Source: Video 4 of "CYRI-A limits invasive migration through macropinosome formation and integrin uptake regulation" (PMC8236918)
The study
The authors study CYRI-A, a little-known relative of CYRI-B, which restrains the Scar/WAVE complex, a driver of actin assembly. Using live imaging of cultured mammalian cells, they ask where CYRI-A goes and whether it has a role in macropinocytosis (bulk uptake of fluid) and cell migration.

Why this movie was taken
To compare CYRI-A with actin in live cells. Four clips, each with a title card label. Clip 1: COS-7 cell with GFP alone (cyan, control). Clip 2: COS-7 cell with P16-GFP-CYRI-A (cyan; GFP inserted inside CYRI-A after proline 16). Clip 3: zoom of a COS-7 cell with P16-GFP-CYRI-A. Clip 4: zoom of a HEK293T cell with P16-GFP-CYRI-A, shown as cyan, magenta and merged panels, left to right. LifeAct-RFP (magenta) labels filamentous actin in all clips. Arrows in clips 2 and 4 mark what the authors call vesicles. Airyscan confocal, 9 s per frame, played at 10 frames per second; clip 1 has a printed clock starting at 0 s. Scale bars 10 µm (clip 1) and 5 µm (clip 4).

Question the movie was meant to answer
Do the cyan and magenta signals occur at the same structures, how does each change over time there, and does GFP alone behave differently from GFP-CYRI-A?

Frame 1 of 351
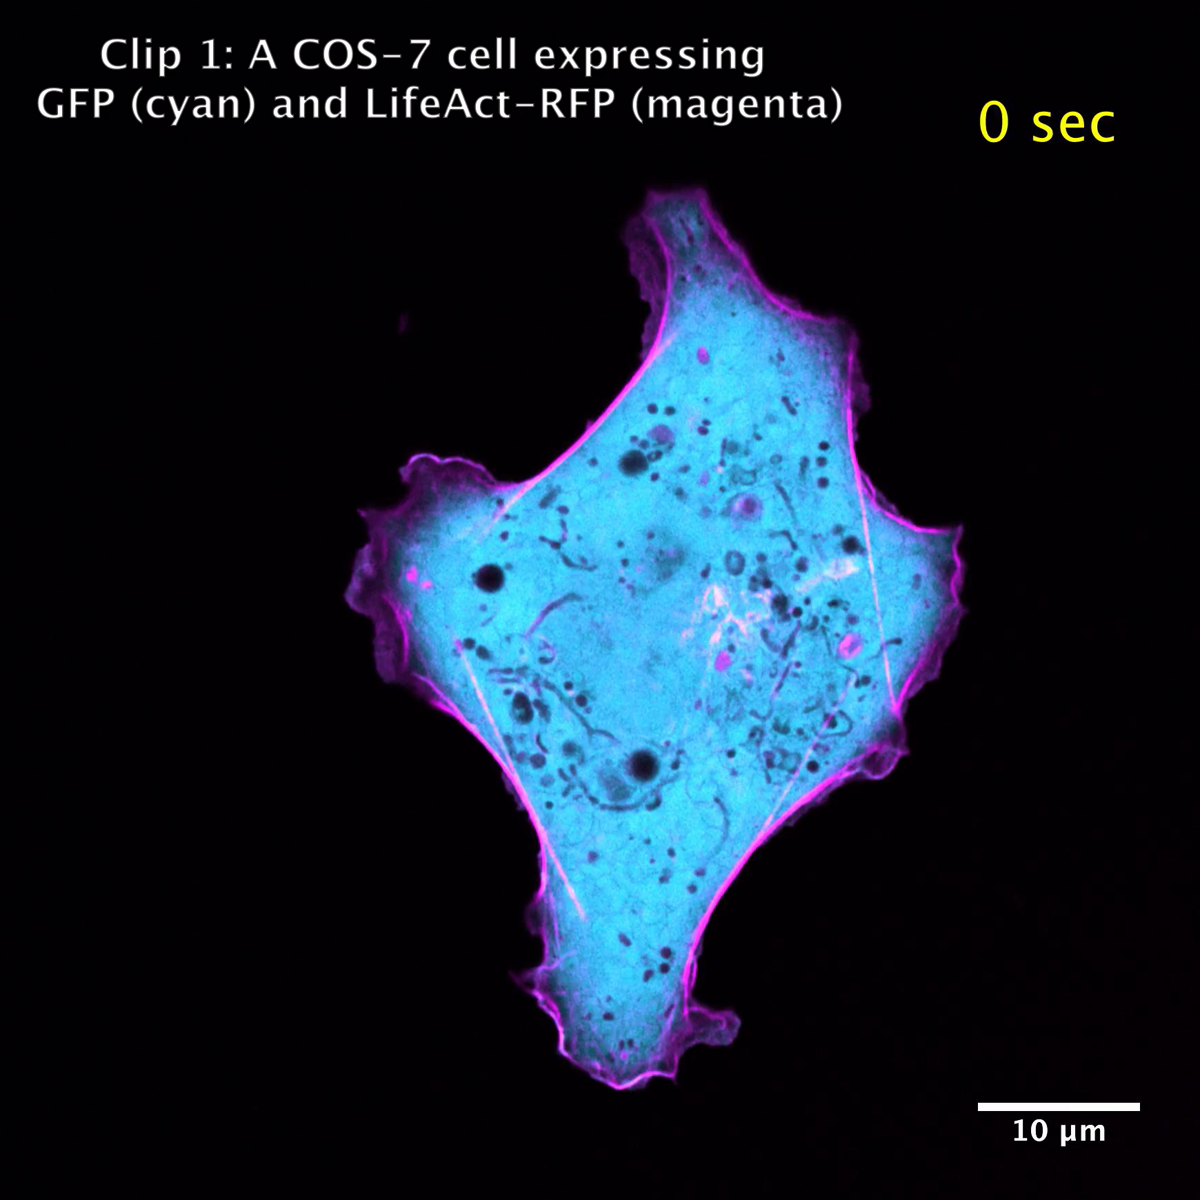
This COS-7 cell builds its edge by assembling actin. In other work, active Rac1 switches on Scar/WAVE, which drives Arp2/3 to grow branched filaments that push out lamellipodia and ruffles. Ruffles can fold back and seal around fluid as macropinosomes, which usually lose their actin coat as they mature. CYRI-B restrains this pathway by binding active Rac1; the experiment asks whether CYRI-A joins actin at such structures, and when. Free GFP is the control, showing what a protein with no targeting does.

At the start, the cell is spread and anchored at several corners. LifeAct marks thin ruffling sheets there, while taut bundles line the concave edges between them and a few straight stress fibres cross the interior, probably under myosin tension. GFP fills the cytoplasm and, apparently, the nucleus, and enriches on no membrane. Organelles exclude it: the thread-like gaps are probably mitochondria, and the round ones endosomes, macropinosomes or lipid droplets. GFP is faint in the ruffles, most simply because they hold little cytosol. LifeAct also labels a perinuclear network and a few internal spots and rings, which could be actin on vesicles or RFP accumulated in lysosomes. One frame cannot show which round compartments are newly internalised.

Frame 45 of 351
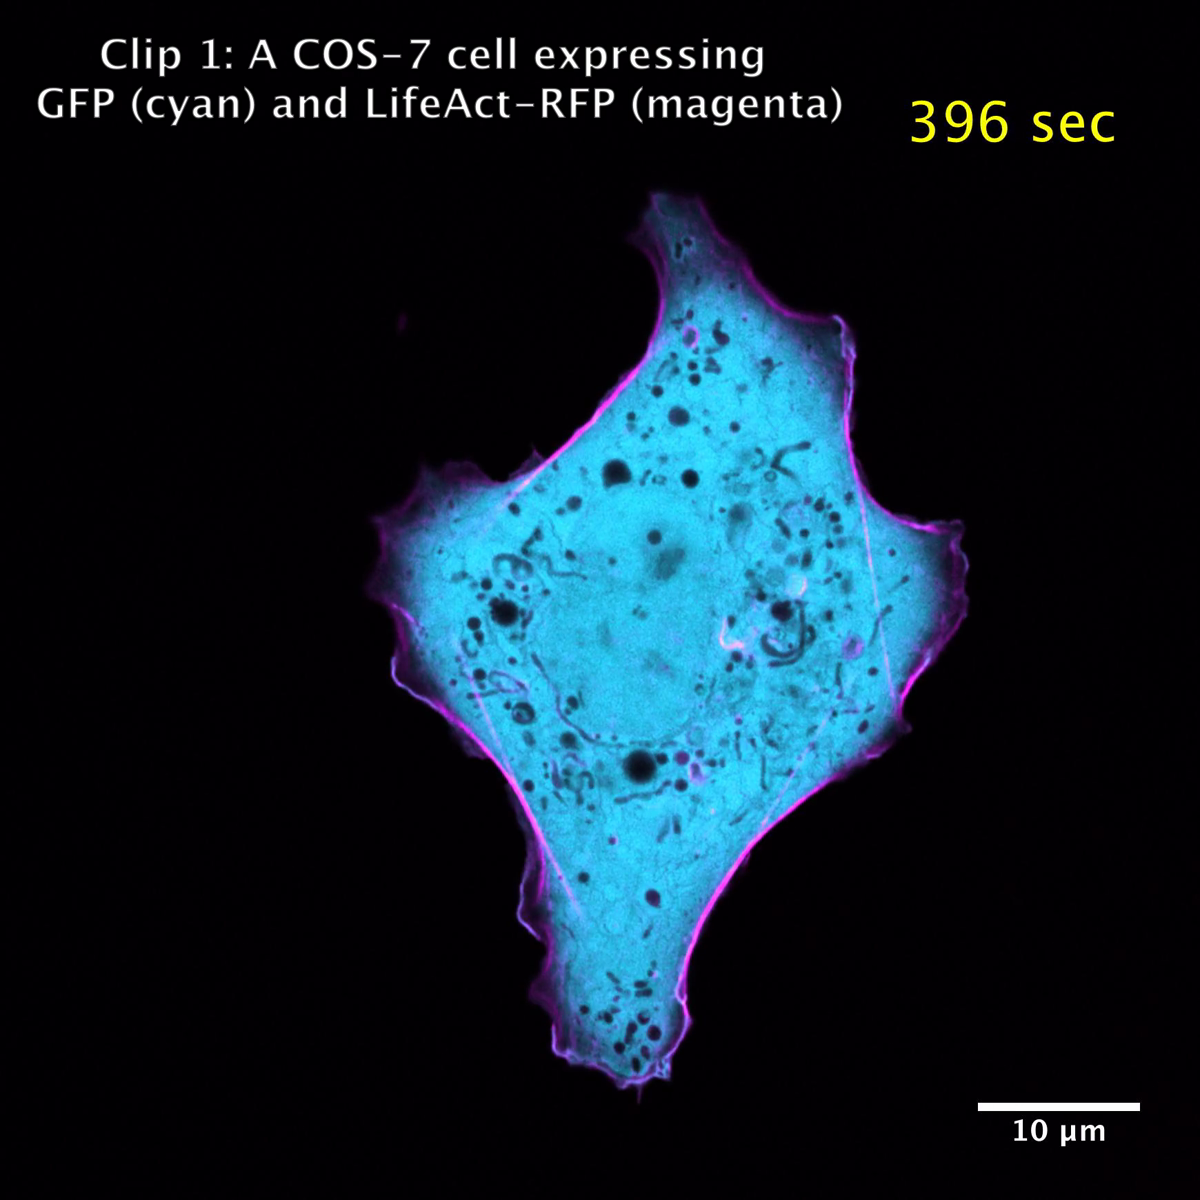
The cell keeps remodelling its edge without migrating: over 396 s its corners hold their positions, and the taut bundles between them barely move while thin sheets advance and withdraw within minutes. One broad, smooth lobe stands out at the upper shoulder by 261 s and has shrunk back by 396 s, which fits bursts of branched actin assembly that retrograde flow and disassembly then undo.

Free GFP still coats no vesicle. It does show up along some folded ruffle rims with LifeAct, probably because thicker folds hold more cytosol, so overlap at the edge alone would be weak evidence for recruitment. The nuclear outline is now clearer, confirming that GFP fills the nucleus; nucleoli probably make the darker patches.

Large GFP-excluding vacuoles persist without gaining an obvious LifeAct coat. Some LifeAct-positive round compartments fade while one near the right-hand stress fibre lasts, and the perinuclear network shrinks to a short hook. Actin loss, bleaching or a focal shift could each contribute. I cannot trace any vesicle from a ruffle inward.

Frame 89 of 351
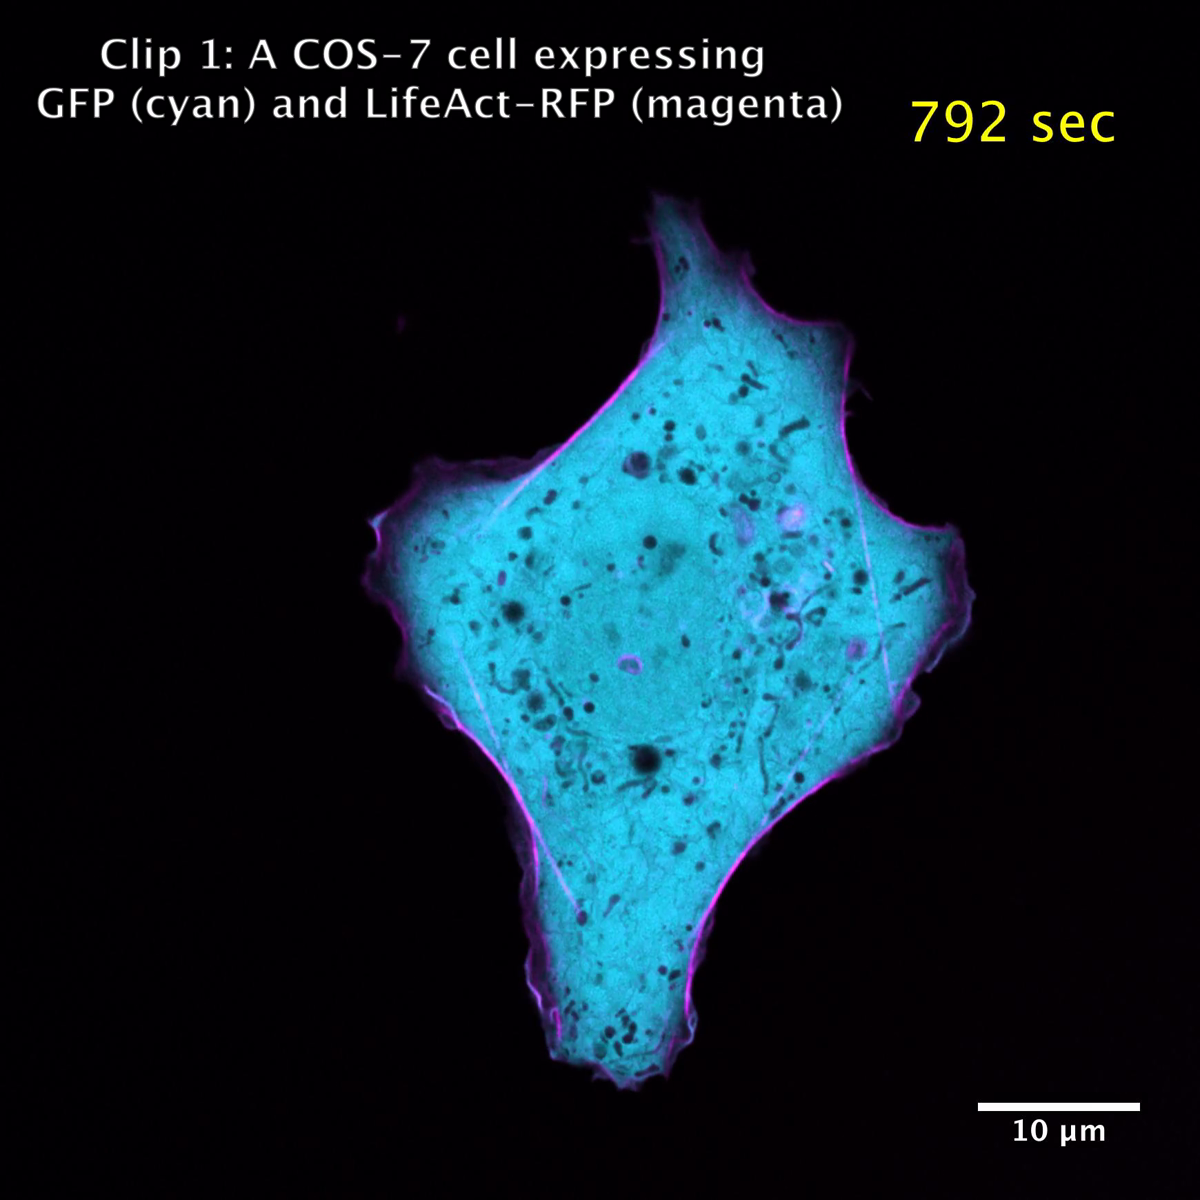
The cell now carries LifeAct signal on several internal compartments, and at least one of them is transported there rather than assembled in place. A small LifeAct crescent appears at the upper left margin of the nucleus at about 590 s, travels roughly 9 µm at about 0.1 µm/s, and settles over the nuclear area by 675 s, where it stays to 792 s. It probably coats one side of a vesicle passing above or below the nucleus; this speed would suit a motor or an actin tail, which the movie cannot separate. Free GFP stays at about the level of the surrounding cell on it, so it is not recruited.

The vacuole just above the nucleus, still dark at 657 s, has become LifeAct-positive by 729 s, which amends my earlier remark that these vacuoles gain none. The patch to the upper right of the nucleus brightens again where one was already bright near 200 s. Actin assembling on endosomal membranes would fit both, but RFP delivery into lysosomes or movement into focus could look similar. New signal at least argues against bleaching as the only cause of earlier losses.

At the edge, ruffles keep turning over and the top extension narrows, but tension bundles and anchors hold. I see no ruffle close into a macropinosome.

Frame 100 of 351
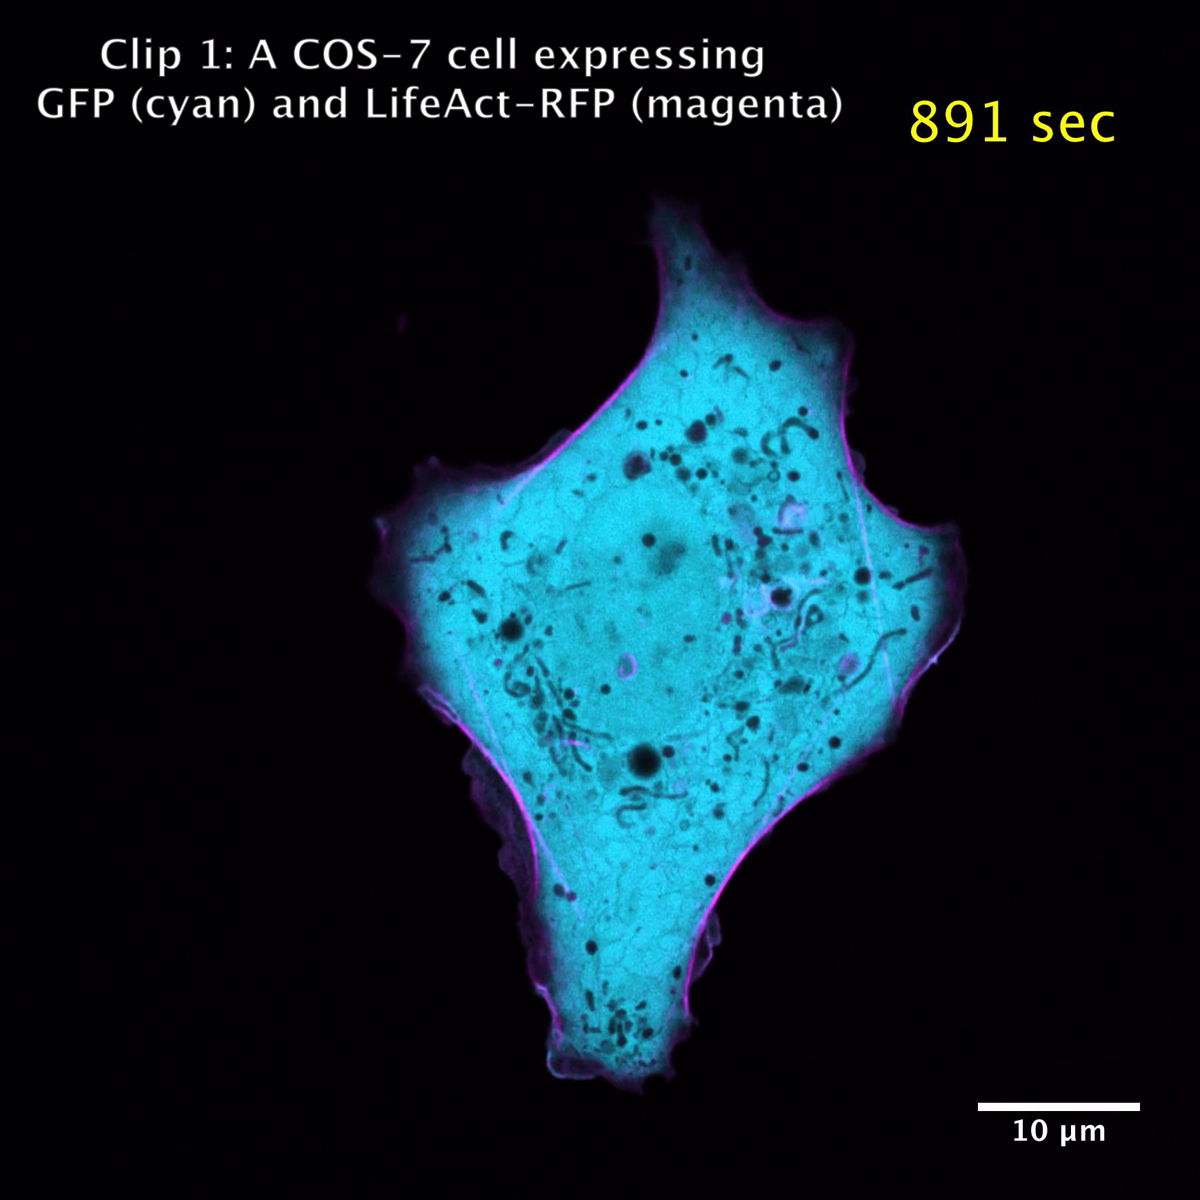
The cell restarts protrusion along the lower left flank, a stretch of edge that ruffled earlier and had quietened. From about 800 s a thin LifeAct-positive sheet creeps outward past the taut bundle, and by 891 s it has advanced 1 to 2 µm along much of the flank, while a smaller ruffle forms on the opposite side of the tail and a broad lip spreads from the tail's lower corner. The bundle stays in place, so branched actin is probably pushing membrane out beside a contractile cable that has not been dismantled. The new sheet holds little GFP, as expected of a thin protrusion.

Inside, the crescent over the nucleus has now kept its LifeAct signal for about 5 minutes, most of it without moving, and the vacuole above the nucleus for over 2.5. That makes brief actin coats a poor explanation, and the vacuole's filled look makes RFP in its lumen more plausible. GFP coats neither. Interior stress fibres dim as GFP fades at the margins and mitochondria sharpen, so a rise in focus could explain this without fibre disassembly. I see no macropinosome close.

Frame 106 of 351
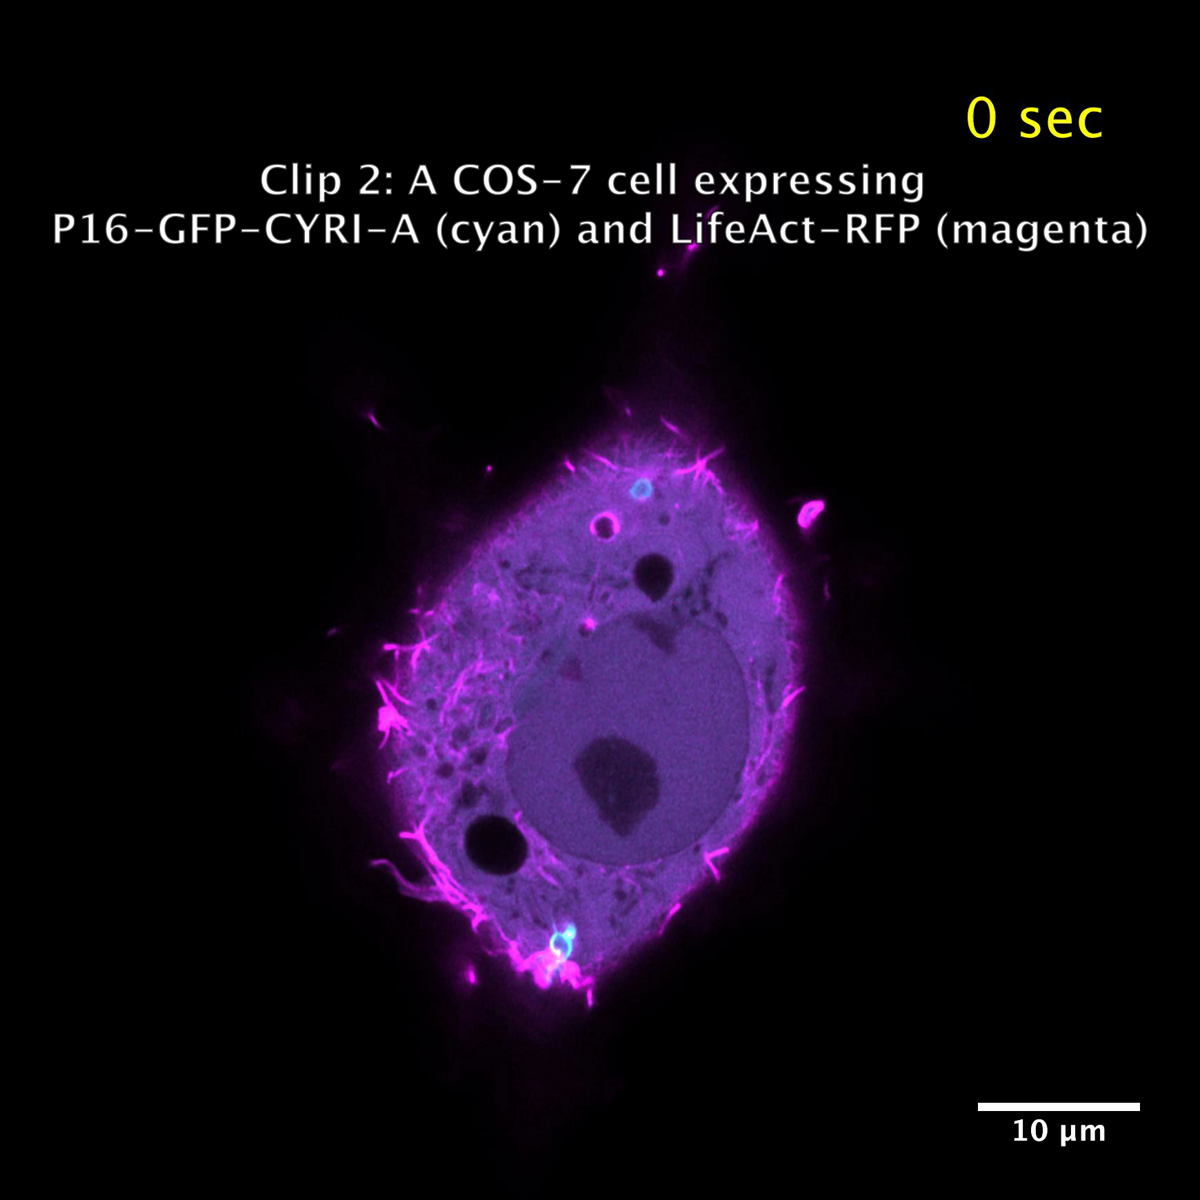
The system is now a different COS-7 cell, at its own 0 s, and here GFP-CYRI-A does what free GFP never did: it concentrates on selected vesicles. One CYRI-A ring with a small knob lies against a LifeAct-rich cluster of ruffles at the lower edge, where a macropinosome could be forming or have just sealed. A second, about 1.3 µm across, sits just inside the upper edge with little LifeAct. Its neighbour shows the reverse, a strong LifeAct ring without obvious CYRI-A, and the larger vacuoles carry neither.

CYRI-A may therefore bind vesicles only at a certain stage, perhaps through active Rac1 as CYRI-B does, but one frame cannot order actin and CYRI-A or exclude separate vesicle classes. The remaining CYRI-A appears diffuse in cytoplasm and nucleus. LifeAct spikes ring the cell, probably ruffles and microvilli cut across in a plane above the spread base, so its edge is not directly comparable with the control's.

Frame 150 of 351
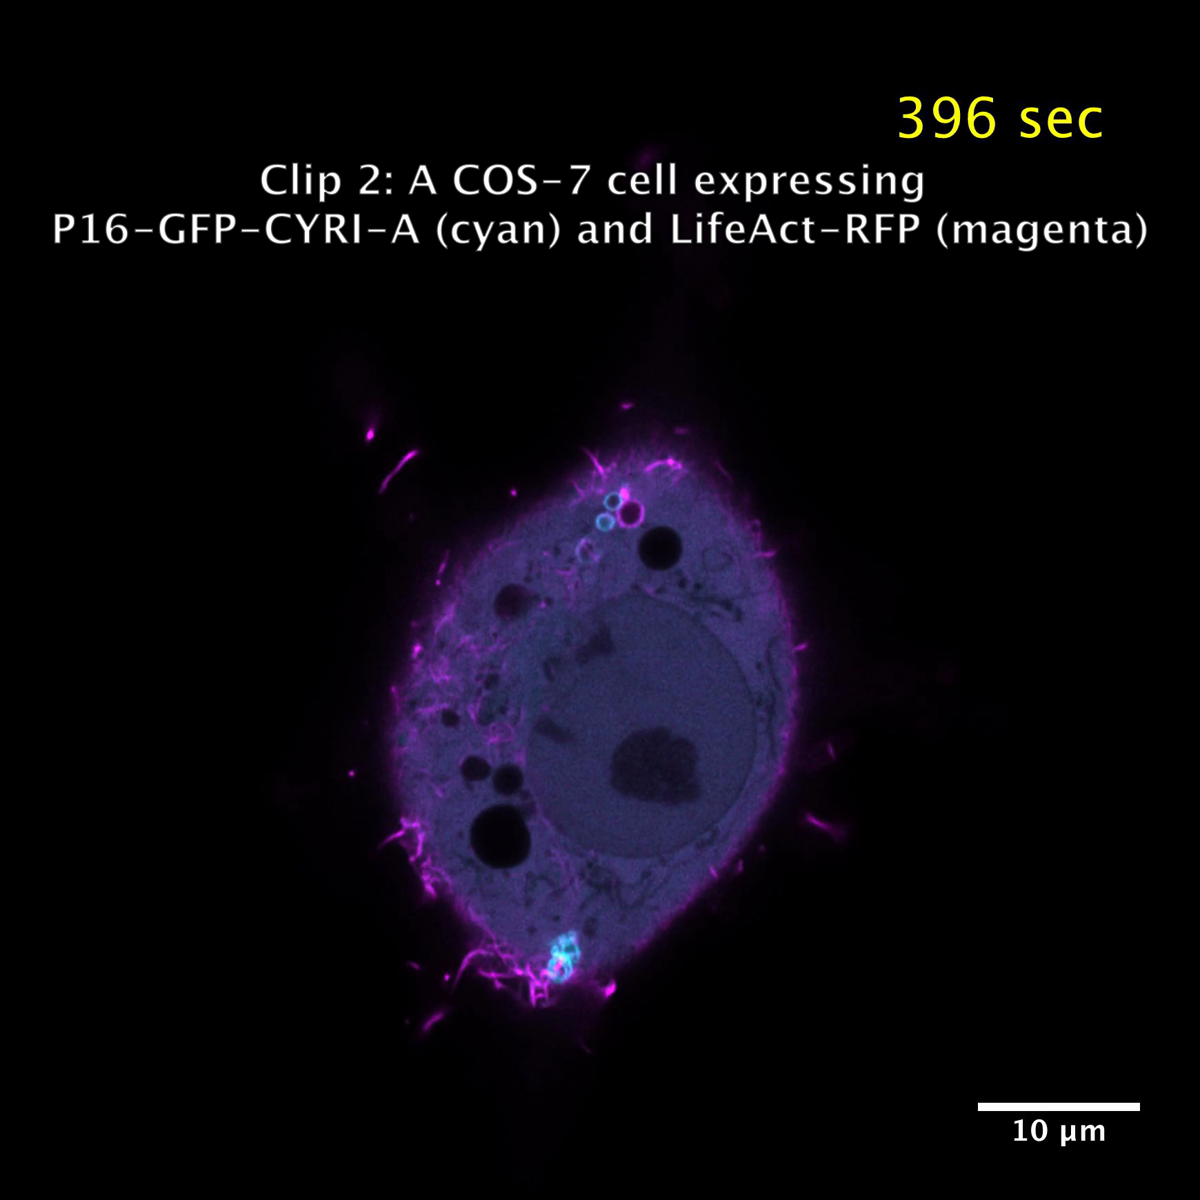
CYRI-A and actin take turns on single vesicles near the upper edge, so the earlier contrast between CYRI-A-only and LifeAct-only rings was largely a difference of phase. The LifeAct ring present at 0 s gains CYRI-A within 18 s and loses it by about 54 s, then fades and cannot be followed for half a minute. The ring in its place regains LifeAct from 117 s, some 45 s before CYRI-A joins it; CYRI-A peaks at 207 s, is gone by about 270 s, and peaks again at 342 s. Actin leading CYRI-A would fit recruitment of CYRI-A by active Rac1 as a delayed brake, a feedback others have proposed (PMC10212538). LifeAct falls slowly, however, and outlasts the 207 s CYRI-A pulse, so CYRI-A need not be what removes it. From about 306 s a neighbouring vesicle shifts the other way, losing CYRI-A by 350 s and then gaining LifeAct.

At the lower edge, CYRI-A stays on membrane beside ruffles throughout. The compartment extends a thin CYRI-A-positive tubule inward at 63 s, elongates, and ends as a lobed cluster, probably through tubulation, fusion or clustering. Large vacuoles remain uncoated, so CYRI-A is selective. LifeAct dims by nearly half across the whole cell, so bleaching contributes to its slow losses but not to its returns; I see no cup seal.

